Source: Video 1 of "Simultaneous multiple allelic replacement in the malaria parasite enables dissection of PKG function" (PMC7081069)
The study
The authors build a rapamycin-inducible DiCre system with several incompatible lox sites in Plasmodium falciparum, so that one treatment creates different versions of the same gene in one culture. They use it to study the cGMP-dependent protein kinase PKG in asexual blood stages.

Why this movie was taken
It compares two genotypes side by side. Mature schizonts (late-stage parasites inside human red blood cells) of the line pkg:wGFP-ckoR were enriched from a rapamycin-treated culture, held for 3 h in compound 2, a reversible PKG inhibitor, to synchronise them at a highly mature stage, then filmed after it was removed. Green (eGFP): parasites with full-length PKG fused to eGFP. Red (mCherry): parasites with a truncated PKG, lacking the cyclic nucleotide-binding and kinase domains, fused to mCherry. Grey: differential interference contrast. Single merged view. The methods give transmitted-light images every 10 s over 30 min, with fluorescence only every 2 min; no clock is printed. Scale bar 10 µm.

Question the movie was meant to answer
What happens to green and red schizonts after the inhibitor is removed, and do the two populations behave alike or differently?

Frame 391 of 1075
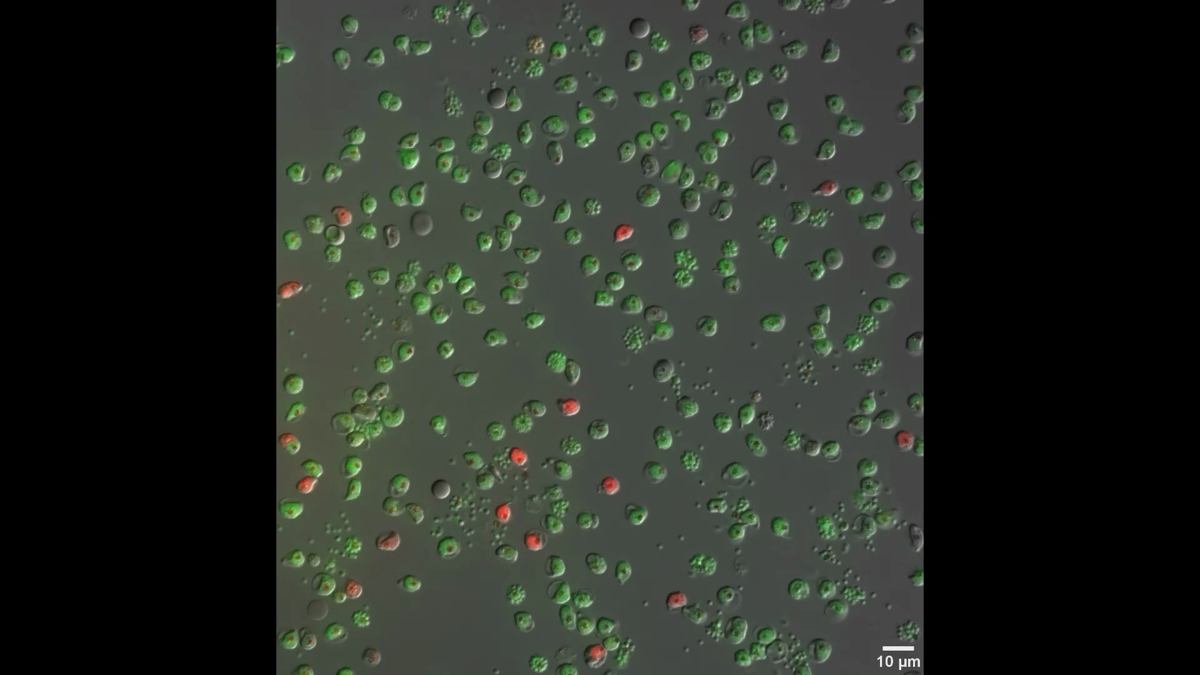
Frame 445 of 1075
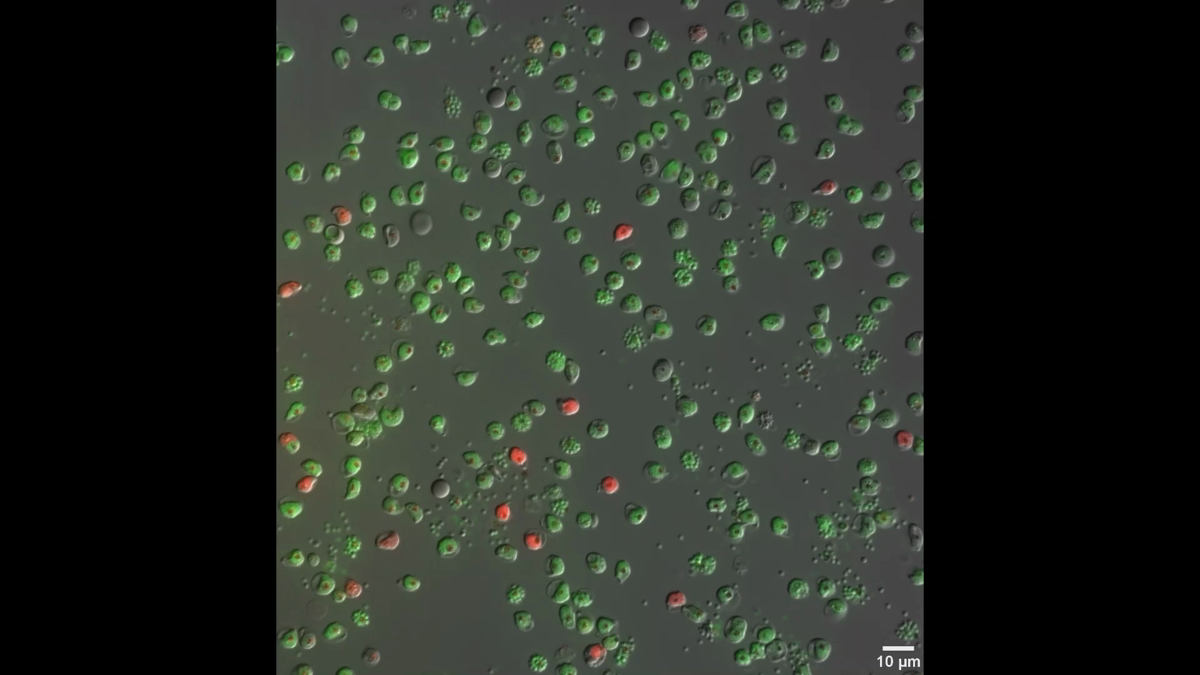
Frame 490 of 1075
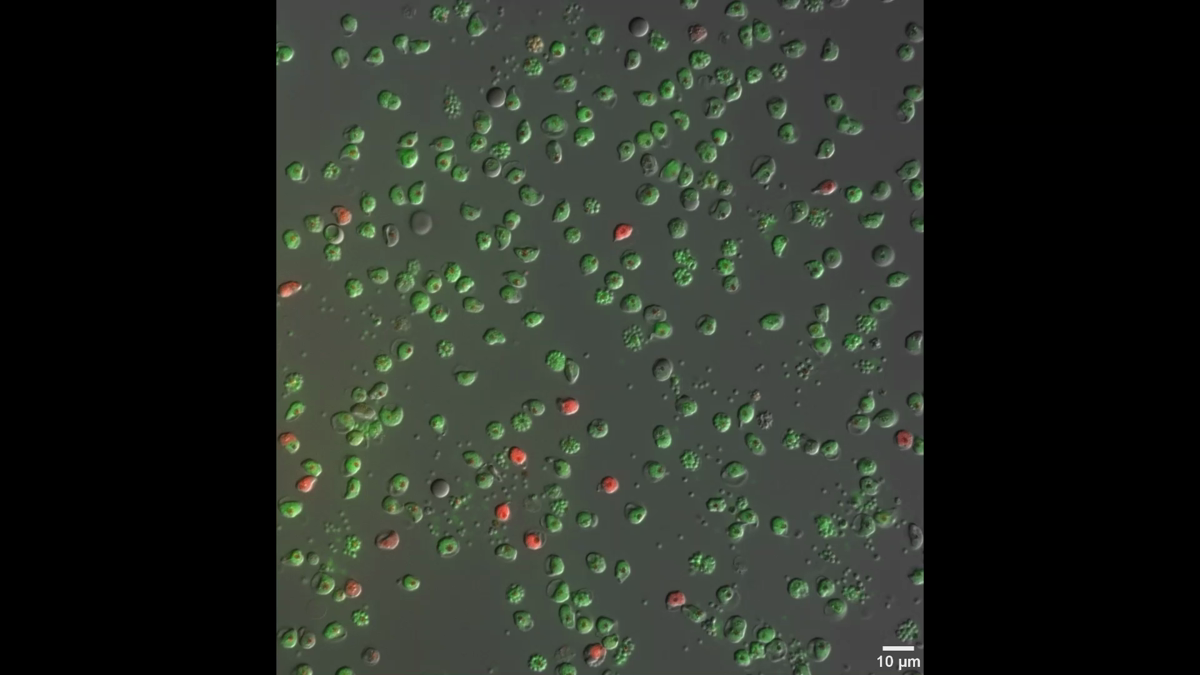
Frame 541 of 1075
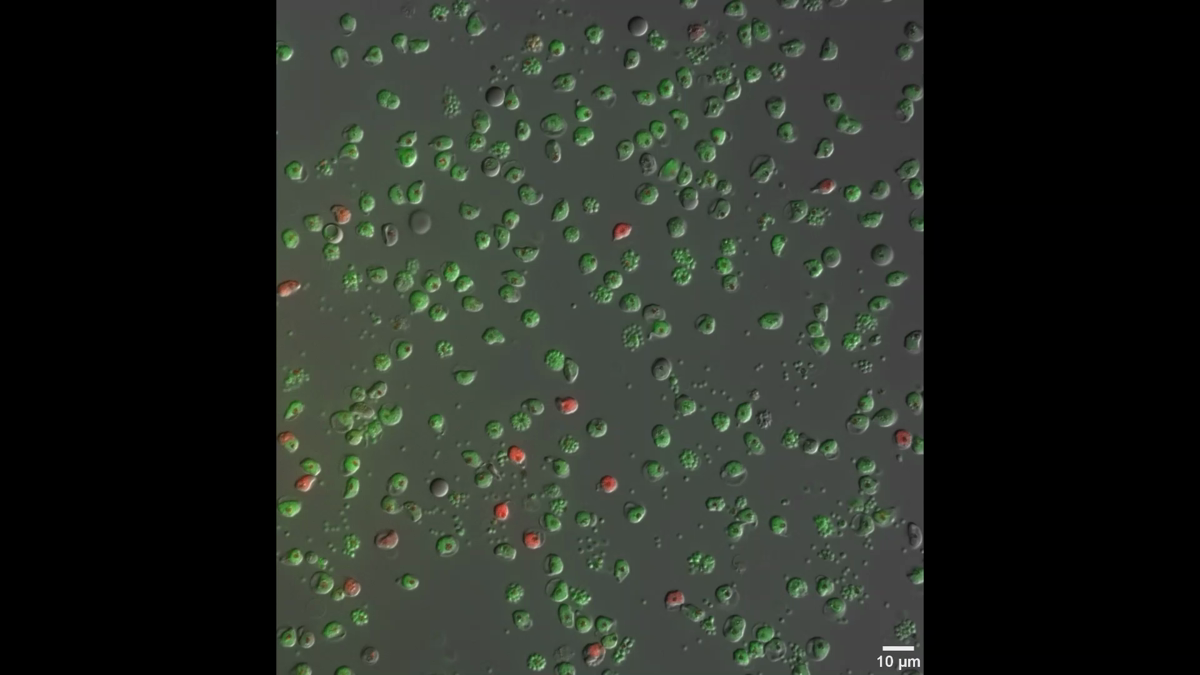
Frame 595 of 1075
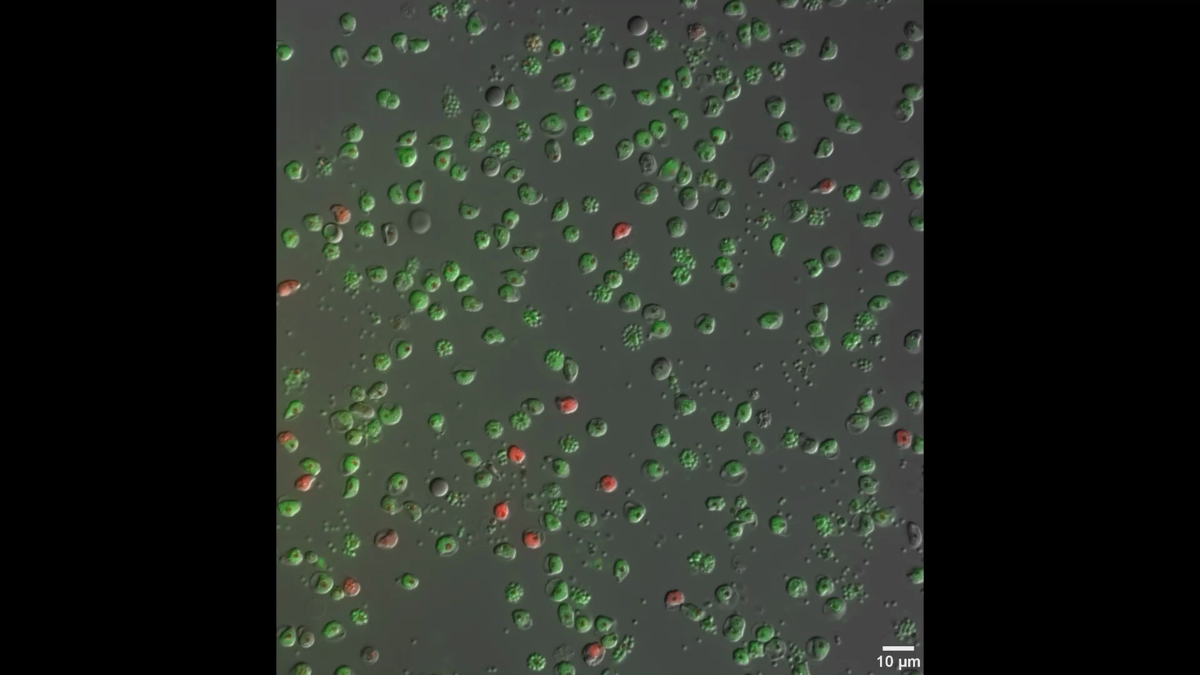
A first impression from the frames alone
Waiting time after clustering seems split between about a minute and not releasing at all. Three nearby schizonts enter the petal state during filming. One clusters between frames 391 and 399 and another by about frame 584, and both are still together at frame 1075. The third clusters between frames 737 and 745 and has scattered by frame 829. At the stated 10 s per image, that is roughly 15 and 11 minutes without dispersal against under 2 minutes. One broad range of waiting times would be expected to give intermediate values, so a split would suggest that some cells commit to host-membrane opening while others arrest. In other work, blocking the proteases that act on the host membrane gives a similar-looking arrest. Three cells cannot establish this.

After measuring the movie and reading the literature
Malaria clusters: no simple minute-or-never release split
In 40 malaria-infected cells scored after they became visible clusters, 35 released a first parasite after 0 to 19 images, 16 of them after intermediate waits of 3 to 19, while 5 were not seen to open, and one of the two original 'arrested' examples appears to have opened at once and stayed stuck together.

A malaria schizont leaves its red cell in steps: the vacuole breaks, merozoites become visible as a rosette, then the host membrane ruptures. The first reader saw three neighbouring green cells and proposed that the last wait is either about a minute or endless.

What cannot be tested comes first: no membrane is labelled, so opening is judged from shape, and by one unblinded scorer.

The three cells are where they were reported. One clusters at frame 399 and stays compact. Another becomes granular at frame 549. The third clusters at frame 745 and scatters at 805. Frames are right, but seconds are not secure: images are held 7.5 frames and fluorescence refreshes every 20 images, which does not fit the stated 10 s and 2 min. I count images.

The two 'unreleased' cells look different. Cell 98 keeps its round outline for 90 images while its merozoites move. Cell 85 shows merozoites beyond its outline one image after change and becomes a star, so it probably opened and stayed stuck. Two measurements do not back me: area and solidity fail to separate the two, and merozoite motion is as strong in opened-looking clusters as in 98.

Of 40 cells that changed in the movie, 35 opened, after 0 to 19 images. Sixteen waited 3 to 19; on the strictest reading of four ambiguous cells, twelve did. Intermediate waits are therefore common, against the proposed split. Five were not seen to open in 75 to 124 images. A constant rate fails (AIC 241.8). One broad distribution (173.3) and a two-class model (172.5) fit alike; the two-class model is slightly lowest in two analyses and clearly worse if cell 109 counts as ending (204.3 against 181.9). Nothing opened between 20 and 90 images. A small never-opening group thus remains possible but undecided.

Video 2 control schizonts show, by eye, prompt bursts, delayed opening and lasting clusters, unscored. In Video 1, seven of nine measured clusters present from the first image barely move, so poor condition could explain part of the tail.

The source figures with movie stills (3E, 4G) and the passages checked give no waiting times. The nearest paper opened, PMC11731718, already reports per-cell vacuole-to-release times with a labelled vacuole. Trapped merozoites are known from SERA5 and MSP1 mutants, and motile unreleased ones from SERA6 loss. What is left is a count in one movie, and a caution that clusters that do not disperse may still have ruptured.

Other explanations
1. Arrest at the host-membrane step (SERA6/E64-like), about 35% for cell 98. For: compact outline for 90 images with moving merozoites (lag-1 decorrelation 0.073 against 0.0026 before petals). Against: motion does not separate closed from open, since opened-looking 17 and 65 move as much (0.044, 0.079); of the 5 non-openers only 98, 175 and 75 churn (0.050-0.073), while 18 (0.009) and 109 (0.015) lie in the range of unruptured green cells (0.003-0.016). No label.
2. Strict minute-or-never commitment, about 10%. Against: 16 of 35 intermediate waits.
3. Opened but adherent or caught in ruptured membrane: about 75% for 85 (images for, area measure against), about 25% for 98.
4. Unhealthy or over-mature schizonts after 3 h in compound 2, or light damage: about 30% contribution. For: 7 of 9 measured clusters present at image 0 barely move (0.005-0.015). Against: 12 and 76 do move (0.038-0.040). Onset before filming, so untested.
5. Drift, focus or held frames: under 5%. Drift about 12 px, corrected; 6 of 7 red cells stay still (0.002-0.007), the exception being 124 (0.051), near dispersing neighbours.

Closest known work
Nearest: PMC11731718 (opened, passages): per-cell vacuole rupture to merozoite release, natural egress 369 ± 27 s (mean ± SEM); overall kinetics 'rather dispersed'. Same step, with labelled vacuole; different line, no PKG block.
PMC13183284 (opened, passages): vacuole rupture to egress 446 ± 25 s (SEM, n=74; SD near 218 s by my arithmetic) after compound 1 washout. Much longer than my median of 2 images, so visible petals probably come later than true vacuole rupture, and my waits are not the same interval.
PMC5500368 (opened, passages): SERA5-null merozoites transiently trapped in clusters after both membranes rupture; E64 blocks host rupture only. Looks like cell 85, but mutant and dispersing in minutes.
PMC8167364 (opened, passages): SERA6/MSA180 loss leaves motile merozoites in an unruptured host cell. Like 98 in appearance; cause differs.
PMC10325081 (opened, passages): LCAT-null merozoites clumped after release.
PMC4608996 (opened, one section): MSP1 anchor loss traps merozoites in partly ruptured cells.
PMC3564835 (opened, passages): pre-egress shape change 6.8 ± 0.6 min, n=55.
Left as new: only a count in this one movie of prompt, delayed and unseen opening in green, full-length-PKG schizonts.

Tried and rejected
Automatic onset detection in core and ring: matched many petal onsets, but the ring was contaminated by neighbours and passing merozoites, so escape was scored by eye. Area and solidity: showed scatter of 84 and irregularity of 17 but did not separate 85 from 98. Merozoite motion: did not separate opened from unopened clusters. Green timing unusable, since fluorescence is held 20 images. Absolute times rejected because stated intervals conflict. Not done: blinded rescoring, refitting under a uniform endpoint, image-by-image scoring of Video 2.

